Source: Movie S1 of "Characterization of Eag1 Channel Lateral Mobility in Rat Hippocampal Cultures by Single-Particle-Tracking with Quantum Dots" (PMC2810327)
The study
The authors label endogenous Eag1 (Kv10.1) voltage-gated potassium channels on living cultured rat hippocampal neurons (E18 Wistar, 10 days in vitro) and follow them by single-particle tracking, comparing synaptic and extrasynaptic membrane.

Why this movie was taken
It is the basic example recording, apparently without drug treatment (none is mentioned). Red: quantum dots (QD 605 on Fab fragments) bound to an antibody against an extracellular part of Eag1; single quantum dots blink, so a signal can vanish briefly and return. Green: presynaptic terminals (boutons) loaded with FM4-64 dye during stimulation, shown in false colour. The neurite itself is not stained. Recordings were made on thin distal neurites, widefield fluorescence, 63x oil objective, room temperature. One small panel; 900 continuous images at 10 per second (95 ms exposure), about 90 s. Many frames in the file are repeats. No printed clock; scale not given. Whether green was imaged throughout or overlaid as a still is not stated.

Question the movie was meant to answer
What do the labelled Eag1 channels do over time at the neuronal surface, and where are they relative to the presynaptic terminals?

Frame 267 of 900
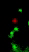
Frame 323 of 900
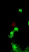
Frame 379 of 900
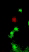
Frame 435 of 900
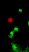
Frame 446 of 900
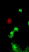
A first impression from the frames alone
Eag1 channel twice enters an off-axis line of unstained membrane, suggesting a branch, a crossing neurite or a flattened membrane sheet. Seen: the quantum dot leaves the bouton-to-bouton line, stays well to the side around frames 293-306, returns to the gap and a terminal, then goes back to nearly the same side line (frames 407, 433, 435, 446). The offset far exceeds localisation error. Inference: real membrane lies there. The positions line up obliquely, and extending that slant leads roughly toward the isolated bouton. This could therefore be the main neurite through that bouton, with the chain's neurite joining it, rather than a minor side twig. Positions between the two lines (frames 267, 379, 382) also leave open a small flat expansion that allows two-dimensional diffusion. A junction or dead-end branch would hold channels near synapses longer with no anchor at all.

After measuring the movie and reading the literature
Single channel wanders around a neurite junction
One labelled potassium channel slips at least three times into a short side arm of an unstained nerve fibre and comes back, and its accumulated positions draw a wide fibre segment with thin arms, which most likely reflects the shape of the membrane there.

What cannot be settled comes first: no membrane image of this site exists, everything rests on one dot, and the idea that a junction holds channels near synapses was not tested.

The excursion itself is real. The dot was located in 398 of 450 kept frames, and 36 of these lie 4.6-8.5 pixels to one side of the bouton-to-bouton line, roughly 0.7-1.3 µm, far beyond the fit error and the stated 50 nm accuracy. There are three clear visits, at 291-307, 401-457 and 599-607. All three entries and exits are seen, although two entry steps are unusually long (5.6 and 5.8 pixels), and after both dark spells the dot returned in the arm. A swap with another dot is therefore unlikely, not impossible.

The track draws the unstained membrane. The side arm is as thin as the segment between boutons (0.47 against 0.43 pixel), but the stem it joins is about twice as wide (0.93). A third arm improves the skeleton fit from 1.64 to 1.04 pixels and a fourth to 0.79, without removing the stem's width. To the reader's question, arms or patch, the answer is thin arms on a broad stem.

Positions across the stem have two peaks. Two separate fibres would make the dot change side in 11-17% of steps; 39% were seen. A sheet gives 39% and a narrow tube 34%, and both fit all five statistics. My first simulation used too slow a diffusion and fitted less well. Sheet and tube remain undecided, with only 87 positions.

Motion along the arm was somewhat slower than in the thin control, 1.80±0.45 against 2.86±0.58 square pixels. Losing the steps that leave a short arm could explain this, but free motion there is not proven.

The arm's direction passes near the isolated bouton without clearly hitting it, so a main fibre through both is open. Movie S2 shows a comparable event: a dot leaves its line for a short spur at frame 599 and is back at 629.

All figures of the paper were viewed. Fig 2A plots mobility over this recording but its panels come from earlier periods; the paper never mentions branches or geometry. The nearest opened paper, PMC3183067, already reads neurite width from quantum dot tracks on hippocampal axons and explains the edge peaks of a projected tube. What remains new is one more case: a Kv10.1 channel at a junction. A membrane stain and many dots would settle the shape.

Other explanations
1. Noise or display scaling. Against: offset 0.7-1.3 µm, three visits, 0.07 px fit error. Under 1%.
2. A different dot on another cell. For: another faint dot passes at the right edge at 599-615; two entry steps are long. Against: 3 of 3 entries and exits continuous, 2 of 2 dark spells end in the arm. About 5%.
3. Crossing neurites of different cells. For: the arm's line runs close to the isolated bouton. Against: the dot passes between all parts, needing continuous membrane (inference; antibody bridging was not tested). About 6%.
4. Two parallel thin fibres in the gap. For: two-peaked transverse positions, BIC gain 15.3. Against: tubes give 7.5 on average (up to 24), sheets reach 16; separate lines give 29 or more and far too little switching. About 5%.
5. The fibre itself moves sideways. Against: parts are revisited in alternating order within seconds. About 3%; no membrane image to exclude it.
6. Binding or slower motion in the arm ("no anchor" is the reader's wording). Movement along the arm is 1.80±0.45 px² per 0.2 s against 2.86±0.58 in the thin control, and overall MSD in the arm is 0.050 against 0.140 µm² in the stem. The arm is short and steps that leave it are dropped, so this biases low; including all steps starting there, 3.8 against 4.6 px². Weak, not significant, but it does not support strictly free motion.

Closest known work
PMC3183067 (opened), nearest: quantum dots on axons of cultured hippocampal neurons; positions are used to measure neurite width (75-550 nm), tube projection enriches the edges, and tracks report membrane shape below the diffraction limit. Same principle and cell type. Differs: GPI-anchored GFP, straight stretches only. It asks for several thousand positions for a reliable width fit; here there are 87 in the stem, so my width is rough.
PMC9421586 (passages only): network reconstruction from dense trajectories; mainly ER.
PMC8440873, PMC8714070, PMC4987283 (search openings only): axon branch sites, origins of branches, lateral diffusion of GABAB receptors into terminals.
Left as new: only that one Kv10.1 channel is seen doing this at a junction between boutons.

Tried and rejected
- Strict thin Y: stem residual stays at 0.93 px, twice the thin control.
- Two parallel fibres: rejected by switching rate at both diffusion values.
- First simulation used too slow a diffusion (8 px²/s; along-stem MSD of 5.1 px² suggests about 13); repeated.
- Pixel locking: fractional positions near even.
- Defocus in the arm: spot width 1.55 px in arm and stem.
- Unconstrained three-arm fit: implausible geometry.
- Main fibre running exactly through arm and isolated bouton: bouton centre falls just outside the bootstrap range; undecided.

